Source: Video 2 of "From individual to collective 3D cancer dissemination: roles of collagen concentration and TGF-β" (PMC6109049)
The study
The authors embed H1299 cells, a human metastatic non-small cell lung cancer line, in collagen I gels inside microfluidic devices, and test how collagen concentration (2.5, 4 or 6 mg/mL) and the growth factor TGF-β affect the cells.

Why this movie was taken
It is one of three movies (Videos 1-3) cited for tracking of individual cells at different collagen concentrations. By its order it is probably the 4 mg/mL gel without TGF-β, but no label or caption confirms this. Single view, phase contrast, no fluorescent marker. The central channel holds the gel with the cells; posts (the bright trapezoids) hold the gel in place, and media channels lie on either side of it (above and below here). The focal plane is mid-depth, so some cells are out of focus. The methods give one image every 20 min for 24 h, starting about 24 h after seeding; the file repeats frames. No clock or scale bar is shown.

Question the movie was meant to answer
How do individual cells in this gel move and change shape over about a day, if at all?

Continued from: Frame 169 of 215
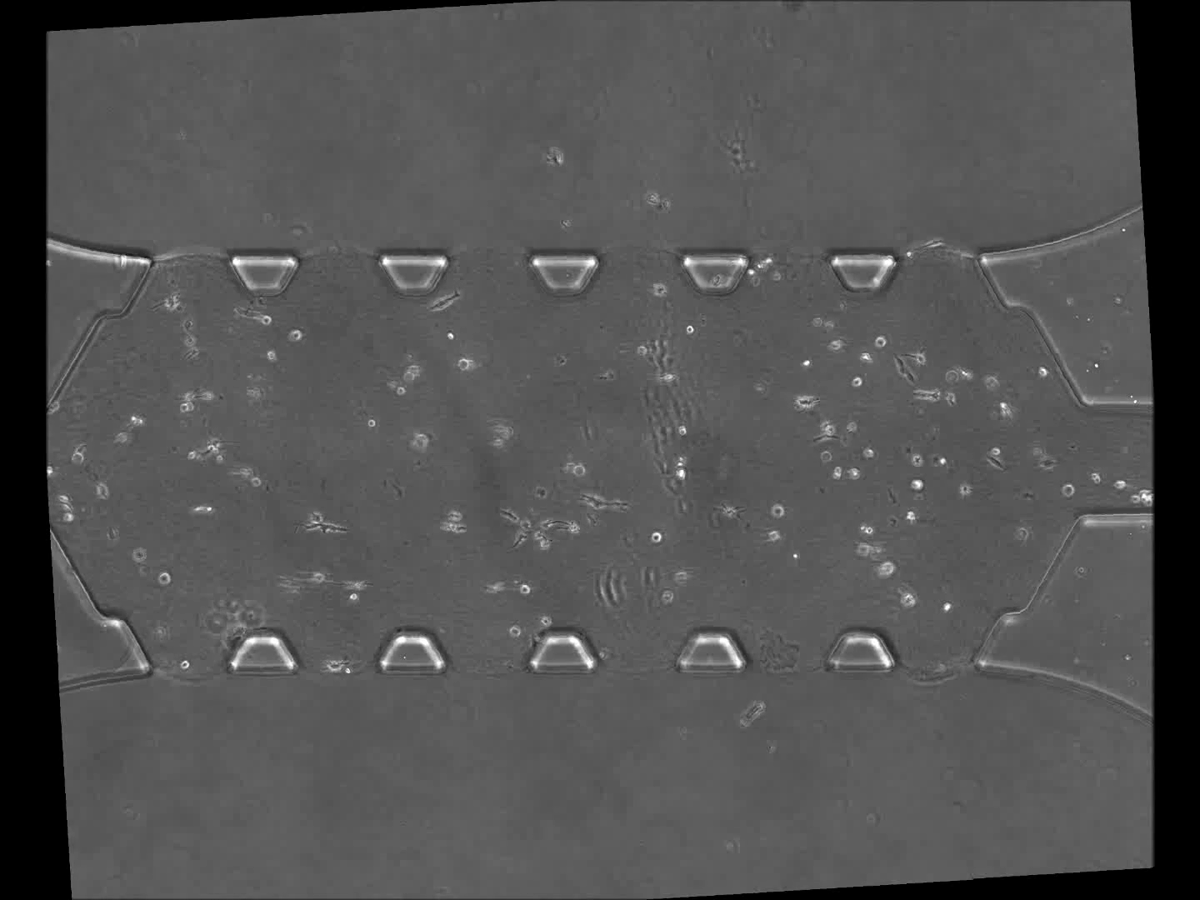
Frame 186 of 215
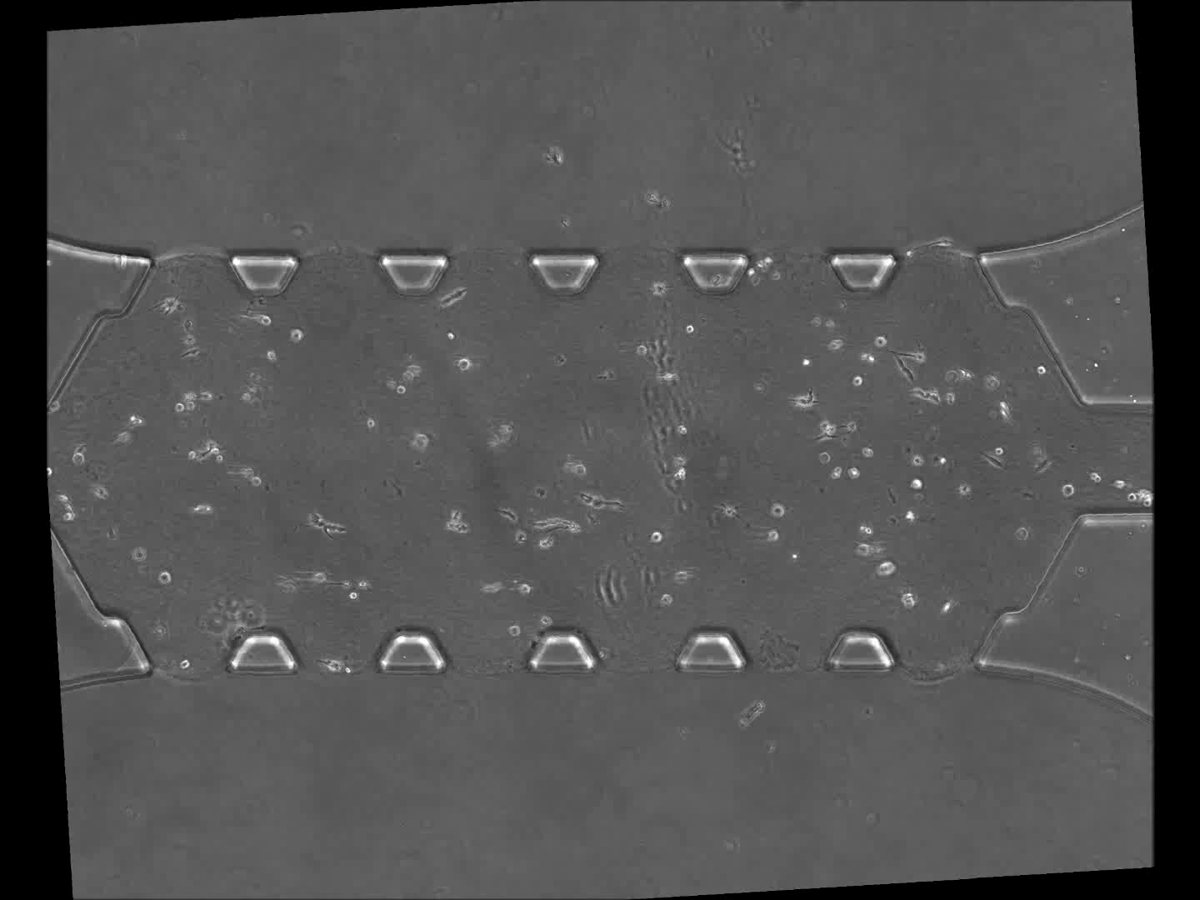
The cells are extending longer, thinner processes while still gaining little ground, over four new images, or about 80 min. In the right-hand group, the spindle's neighbour progressively sends a thin process sideways past the spindle's upper end, while both bodies stay put. Near the centre, a ray-like cell beside the lower posts now appears linked by a fine strand to a compact cell nearby. Both probably reflect actin-driven protrusion along collagen fibres, with traction too weak or too balanced to pull the nucleus after it; the strand could also be a tensed fibre.

At the gel edge, the tethered cell reaches its farthest point from the fifth upper post, roughly two cell widths along the interface from where it set out, still joined by a thin thread to the bright body it left there. The interface may offer a path free of pores.

Contraction continues elsewhere. In the middle, the star-shaped group loses its left arms and leaves a compact body, while the cells at its right form a smoother strand. In the left half, the round and elongated bodies at the anchored site stay in contact, with a curved process reaching out between them and neither leaving its place.

Near the lower right edge, a small round cell lengthens obliquely late in the interval. The cell beside the second upper post shifts slightly toward the gel edge; most isolated round cells stay put.

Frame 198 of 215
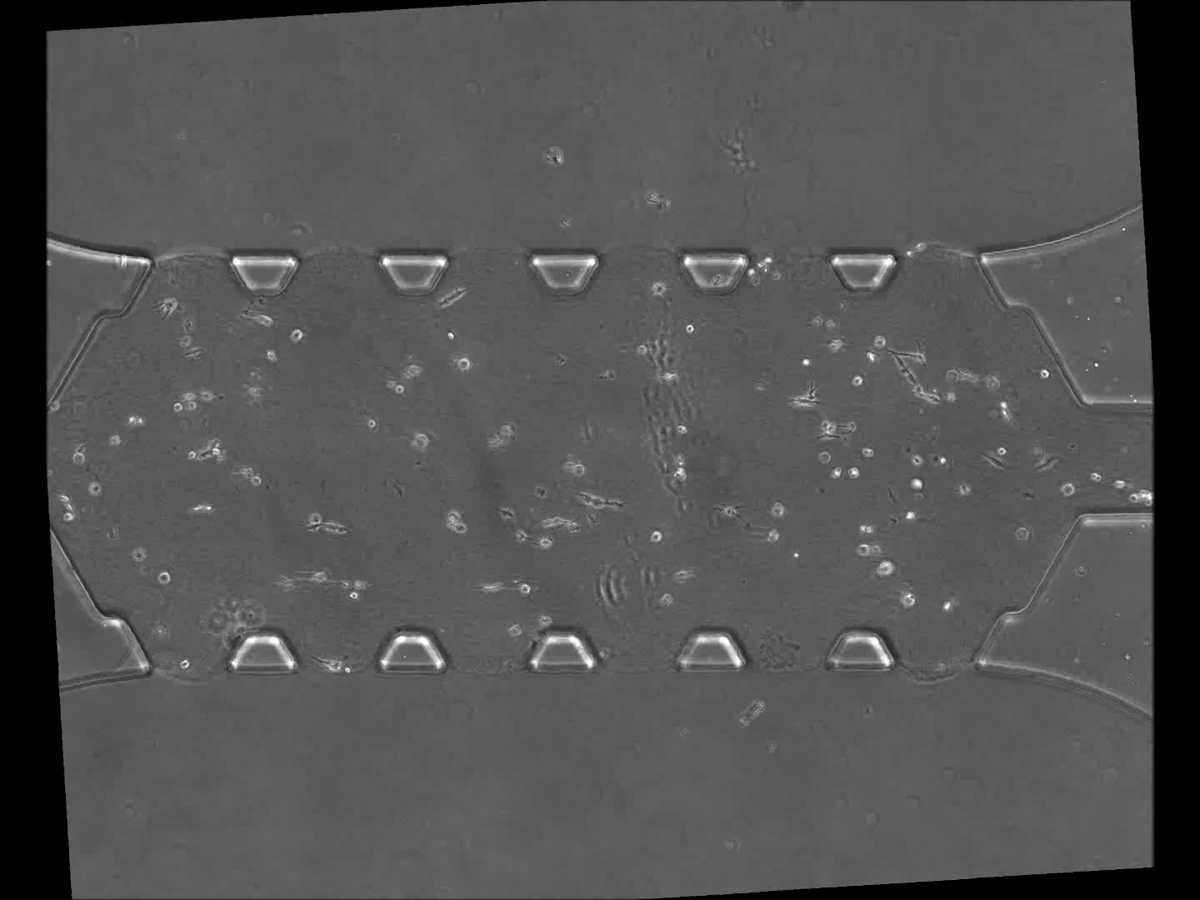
The cell at the gel edge gives back most of the ground it had gained, over three new images, or about an hour. It is pulled toward the fifth upper post by nearly two cell widths, along the thin tether to the bright body it had left there, becoming more compact as it goes. Retraction along an anchored tail, probably by actomyosin tension after the front lost its grip, explains this better than fresh migration, although slack or fluid at the edge could have helped.

Inside the gel, shape still changes more than position. In the right-hand group, the spindle's lower end reaches the cell below early on, and the two keep a nearly continuous strand, through contact or overlap. Near the centre, the fine strand between two cells persists, so it is a fairly stable process or fibre. In the left half, the round body at the anchored site smooths into a ring beside its elongated partner.

Other cells contract: a ragged cell in the middle resolves into two touching round bodies, possibly a division, and one at far left rounds up and slips about half a width back. The oblique cell near the lower right edge rounds again.

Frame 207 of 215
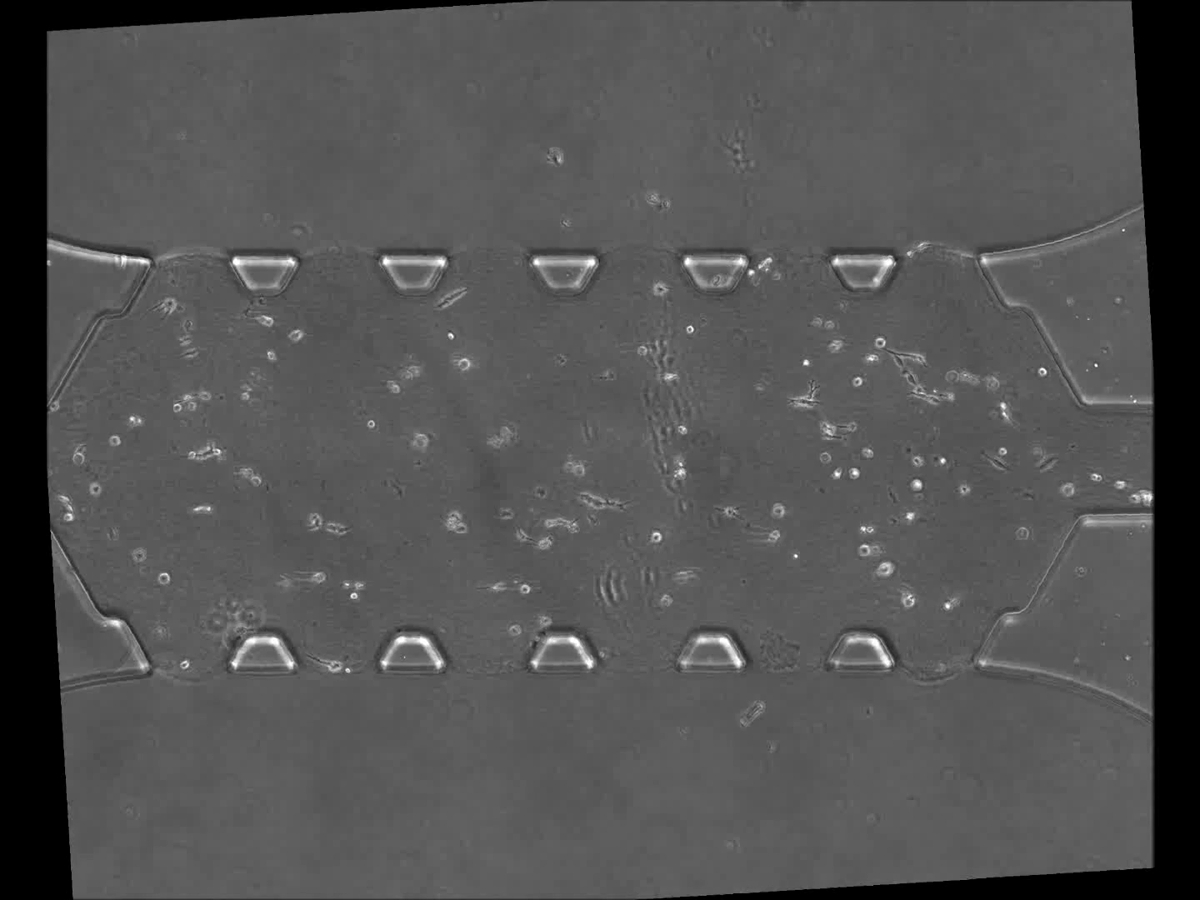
The cells keep swapping extensions for compact shapes at nearly fixed sites, over two new images, or about 40 min. Toward the right end of the gel, the cell below the spindle stretches sideways until its tip meets the round cell beside it. This is probably actin-driven extension along a fibre, although contact and overlap look alike, and the strand-like chain lengthens without moving its cell bodies. Nearby, a star-shaped cell branches the upward arm it has raised.

Retraction dominates on the left. Above the lower posts, the thin processes that had joined an elongated cell to its compact neighbours disappear early in the interval, probably as adhesions release. The spindle beneath the first upper post also shortens, shifting by less than its own length. At the anchored site, a gap opens between the round body and its elongated partner, so the two are separate cells, or have become so.

The edge cell beside the fifth upper post stops recoiling and begins to lengthen again along its tether without gaining clear ground. The fine strand near the centre persists, and most isolated round cells stay put.

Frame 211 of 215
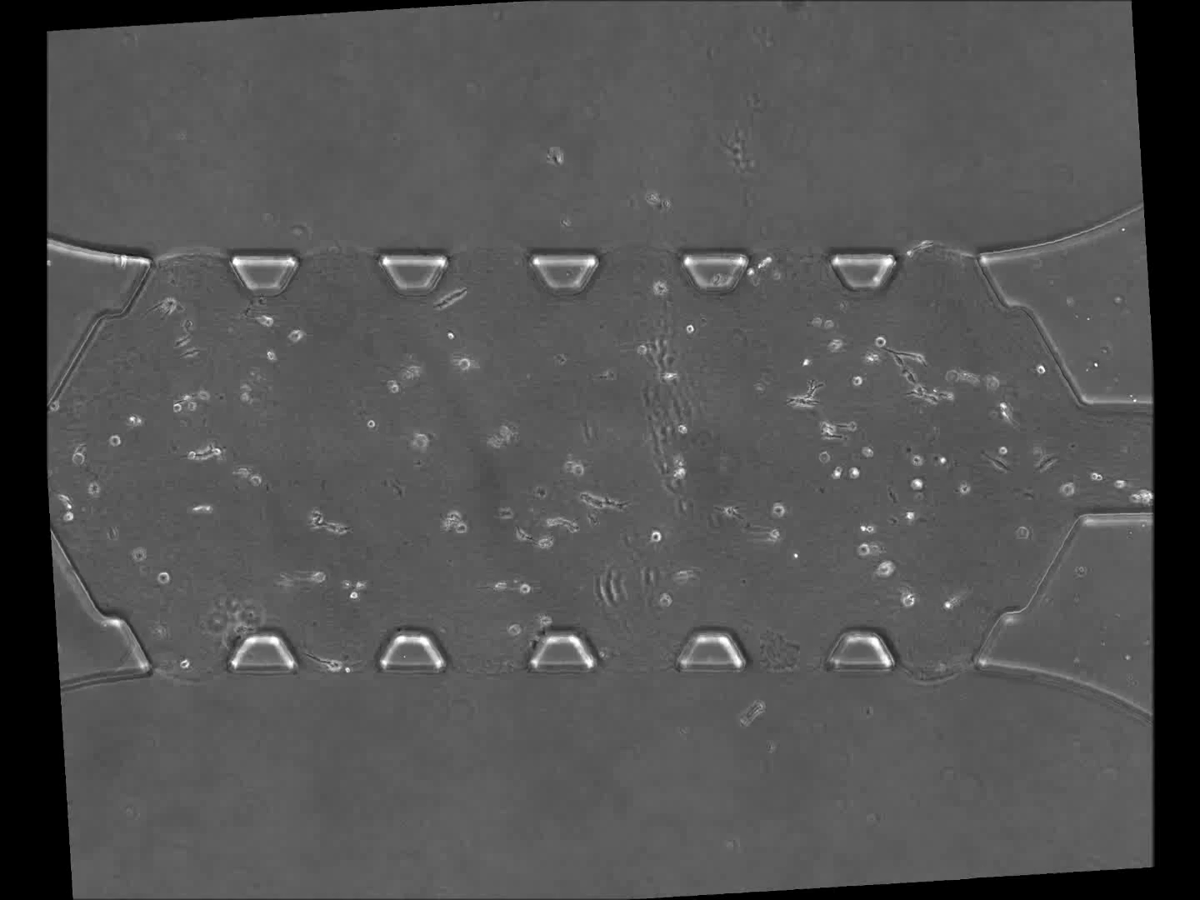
The cells mostly hold their positions over this short interval, one new image or about 20 min, while a few protrusions are rearranged. In the left half, the round body at the formerly anchored site becomes irregular and reaches its elongated partner again, closing the gap between them. Actin-driven extension along a fibre or thread it had kept hold of could explain the quick return, though contact and overlap look alike.

In the right-hand group, a star-shaped cell tilts its upper arm and shows a clearer fork at the tip, probably probing new fibres, while its body stays put. The strand-like chain beside it keeps its form, so those adhesions are probably stable for now. Near the centre, the fine strand looks fainter next to the ray-like cell, through partial retraction or focus. The edge cell beside the fifth upper post stretches slightly outward along the interface again, so its movement is a back-and-forth on a tether, and most isolated round cells do not move.

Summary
H1299 cells in collagen remodel their shape far more than they travel. Probably, actin-driven protrusions grip fibres through integrins and actomyosin contraction pulls back, while small pores or balanced traction keep the body and nucleus in place. The file holds 50 distinct images, each repeated four or five times, so at 20 min per image it spans about 16 h, not the full 24 h. At the start, many cells are compact and a minority spread. In the first six hours one faint cell near the right-hand inlet runs many cell widths, at up to about one width per image, and stops against another cell. By about 4 h (frame 53), cells have traded round and elongated shapes in both directions. Several single bodies become touching pairs that last, which suggests the gel is home to dividing cells: left of the second upper post (from frame 31), in the upper right-hand group (by frame 117) and below the fifth upper post (frames 126 to 151). A left-half cell with a long-held dominant process (frame 104, about 8 h) reads as two bodies from about 13 h (frame 169). One cell at the gel edge slides out about two widths on a tether, then recoils (frames 126 to 198). By about 16 h (frame 211), strand-like contacts link cells in the right-hand group, yet most cells remain near their starting sites.

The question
Most cells move little: among 48 cells that could be followed for at least half the movie, the median net shift was under a fifth of a cell width and nine in ten never strayed a full width. A few do travel, including the faint cell near the inlet (frames 10 to 87) and a far-left cell that crawls about two widths (frames 27 to 113). There is no shared direction. Shape is more dynamic: spread cells extend, polarise, round up and re-extend, while many isolated round cells barely change. The fastest cells are the easiest to lose in such tracking, so the average is a lower bound. Slow creep agrees with other work, where H1299 cells in collagen alone moved only about 3 to 4 µm per hour [PMC5293277]. In the two companion movies followed the same way, cells in Video 1 shifted several times farther and those in Video 3 less, as expected if collagen density rises from Video 1 to Video 3. The movie answers the question partly: it has no scale, no view of vertical movement and no certain identity for cells that touch or leave focus, and with one unlabelled gel per movie it cannot show that concentration causes the confinement.

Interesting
First, a little over half of the elongated cells lie within 30° of the channel's long axis from about frame 104 onward (two thirds at frame 169), against about a third at the start and a third expected by chance. Collagen aligned during filling, or strain between the posts, could guide them. I am moderately sure of the trend, since few cells are elongated and compression streaks run the same way, and unsure of the cause. Measuring cell angles alongside reflectance imaging of fibres, with different filling directions, would test it.

Second, travel in this gel is rare but not impossible. The longest run belonged to an out-of-focus cell, and the edge cell moved only while tethered, then snapped back. Both may have used a surface or interface free of pores. Confidence is low, because each is one cell. Comparing speeds by depth and at the edge across many cells, with beads to detect gel slippage, would test this.

Third, rounding has two outcomes. Some cells round and re-extend without a visible daughter (near the upper left edge, frames 117 to 169), while others round, split and respread (below the fifth upper post). In other collagen work, some cancer cells also divide while still elongated [PMC4872764], which would hide divisions here. I am fairly sure of both patterns, less sure of the causes. A histone reporter with actin imaging, plus myosin or ROCK inhibition, would separate contraction from mitosis.

